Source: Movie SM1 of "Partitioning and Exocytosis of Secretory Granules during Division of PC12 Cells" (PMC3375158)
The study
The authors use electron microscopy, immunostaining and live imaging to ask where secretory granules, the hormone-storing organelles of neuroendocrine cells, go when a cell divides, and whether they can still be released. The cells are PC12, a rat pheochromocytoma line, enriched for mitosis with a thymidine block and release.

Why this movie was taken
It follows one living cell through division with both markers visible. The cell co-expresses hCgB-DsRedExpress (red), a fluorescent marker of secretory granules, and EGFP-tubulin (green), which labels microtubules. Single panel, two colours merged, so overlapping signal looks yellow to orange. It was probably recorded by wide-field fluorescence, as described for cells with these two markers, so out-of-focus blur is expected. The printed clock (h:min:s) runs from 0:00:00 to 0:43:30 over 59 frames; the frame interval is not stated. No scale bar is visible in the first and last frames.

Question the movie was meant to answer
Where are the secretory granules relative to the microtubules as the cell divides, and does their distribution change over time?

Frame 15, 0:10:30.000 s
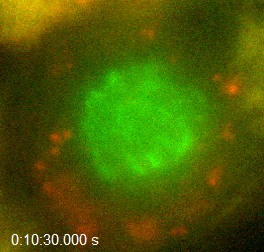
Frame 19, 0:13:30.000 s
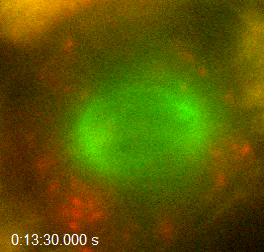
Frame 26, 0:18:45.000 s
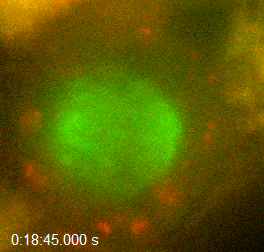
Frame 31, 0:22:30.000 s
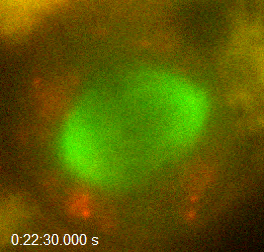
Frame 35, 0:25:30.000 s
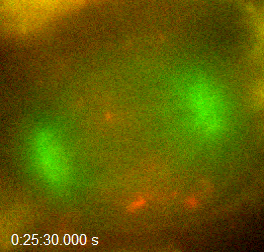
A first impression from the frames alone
Granule groups travel around the mitotic cortex while the spindle rocks: possible readout of a revolving actin wave. Seen: one granule group appears to move roughly 75 degrees around the cell by 16:30 while other groups stay or drift the other way. The spindle turns only about 20 degrees over 13:30-18:00 and later rocks back. Granules that were scattered at 0:00 are collected into a few larger patches on the lower flanks by 21:45-23:15. Known: in some cultured mitotic cells, clusters of actin filaments revolve around the subcortical cytoplasm, stir organelles and can influence spindle orientation. Inference: a revolving actin cluster could move granules locally and nudge the spindle, so one cause would explain both behaviours instead of dynein for the spindle and a separate flow for granules. Actin is unlabelled, and granule identities are uncertain at 45 s sampling.

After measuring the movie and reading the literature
Mitotic spindle wanders while hormone granules shift locally
In the one dividing rat tumour cell that could be tested, the spindle rocked and wandered in rough loops while one streak of hormone granules slid along the edge, but no revolving actin structure was imaged and a shared cause was not shown.

What is missing comes first. Actin was not labelled, frames are 45 seconds apart, and no other movie covers this stage, so a revolving actin cause cannot be tested. All that follows is one cell.

During metaphase the spindle must settle on an axis while the cytoplasm, with its hormone granules, is prepared for sharing. The reader proposed that one revolving actin cluster both carries granules and nudges the spindle.

The spindle turn holds. The axis moved 17.5 degrees clockwise between 13:30 and 18:00 and swung to 22 degrees by 20:15. Earlier it moved further, and at 10:30 it looked nearly round, which suggests tilt. The centroid also made three to four net counterclockwise loops that neighbouring cells did not make, with a period near 6 minutes. Most null tests do not support true periodicity: p runs from 0.007 to 0.39. It is a trend.

The granule part is weaker. One clockwise streak runs from right to bottom at about 14:15-17:15. A line search gives 10 degrees per frame, with p from 0 of 300 to 0.07 in a preselected window. Single granules cannot be followed: matching successive frames does no better than matching frames 12 apart, 109 of 256 against 63 of 134. Gathering is partial: resolved spots fall from a median of 13 to 7 and shift to the lower half, but that shift precedes this window, angular concentration is flat, and bleaching or defocus could lower the count.

Does one cause explain both? Over the whole record granules followed neither spindle displacement nor rotation and showed no net rotation. The streak opposes the centroid loop. Yet within 13:30-18:00 granule angular motion correlated with axis turn (0.425, p=0.049, 22 matches, uncorrected), and streak and turn share a direction. Because the matches fail their null, neither result is dependable. Rocking by cortical pulling plus local granule movement and focus changes is sufficient, but that too is inference.

A revolving actin cloud remains possible. In HeLa cells it circles from prometaphase to anaphase, and irregular circling goes with spindle defects. The single metaphase cell in the source paper's Figure 4 has brighter cytoplasmic actin on one side, but a still cannot show revolution. A metaphase actin wave mixes mitochondria; a limited search found no report for secretory granules.

The source passages found use this movie only for granule exclusion from the midbody.

Verdict: real spindle rocking, one modest granule streak, cause undecided. Imaging actin and tubulin every few seconds in z-stacks, with Arp2/3 inhibition, would decide it.

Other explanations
(a) Revolving subcortical actin cloud. For: in HeLa such clouds circle from prometaphase to anaphase and relate to spindle positioning (PMC7795263); the 1 metaphase cell in the paper's Fig 4 (4 cells shown, stills) has brighter cytoplasmic actin-GFP on one side; the one-handed loop trend; the f19-25 correlation with axis turn. Against: actin unlabelled here; no net granule rotation; streak opposite to loop; loop periodicity not significant in most tests. About 0.25 for the spindle, about 0.1 for one cause of both.
(b) Dynein-based cortical pulling. Established mechanism for spindle positioning; fits rocking; gives no reason for one-handed loops; not tested here. About 0.4, not exclusive.
(c) Cytoplasm displaced by the moving spindle. Predicts opposite granule motion; slope +0.24, not significant, same weak test. About 0.1.
(d) Field drift. Neighbours share about 12 px x drift (x-step correlation 0.63, y 0.16). Spindle steps do not follow their mean in x (-0.02) but correlate 0.46 in y, so some y motion may be shared. Cannot give the axis turn. About 0.05 as full cause; partial contributor.
(e) Different granules entering focus. Fits failed matching and wide-field blur. About 0.5 for the claimed 75 deg travel of one group.
(f) Whole-cell or cytoplasmic rotation with the spindle. Streak and axis turn share direction in f19-25, but the ring shows no mean rotation. About 0.1.

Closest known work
Nearest opened: PMC7795263. In HeLa controls the subcortical actin cloud circles along the cortex, unidirectionally in about 50% of cells; random motion goes with spindle defects. Same: circular mitotic dynamics, spindle rocking. Differs: actin imaged, no granules, not PC12. What is left as new is only a PC12 instance with granules visible, in 1 cell, actin unseen.
PMC4619738 (opened): spindle rocking in about 20% of control HeLa; large xy and z spindle motion in about 53% after BAG3 depletion. Same: rocking, wandering, tilt. Differs: no granules.
PMC11076292 (opened): metaphase actin wave propels and mixes mitochondria. Differs: not secretory granules.
PMC4191959 (opened): less dynamic ring-like actin in HeLa; does not reproduce the revolving pattern.
PMC3003322, Mitsushima 2010 (not available): known here only through PMC7795263 and PMC4191959.

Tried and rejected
Bounded-search neighbour drift (hit search limits), replaced by pairwise drift, whose upper-right track is unreliable at f15-18. First drift routine failed with an argument error. Edge-profile drift too noisy. A fixed kymograph stripe near 240 deg is probably timestamp or neighbour; masked in a check. Granule patch tracking did not beat its null; no movie offered a positive control at this stage and frame rate. Best lines in 7 of 9 start windows across the movie are clockwise, but windows overlap and this was not tested. Saturation and splices: green saturation near 0.2%, no duplicate frames; a jump at f52 lies outside the window.

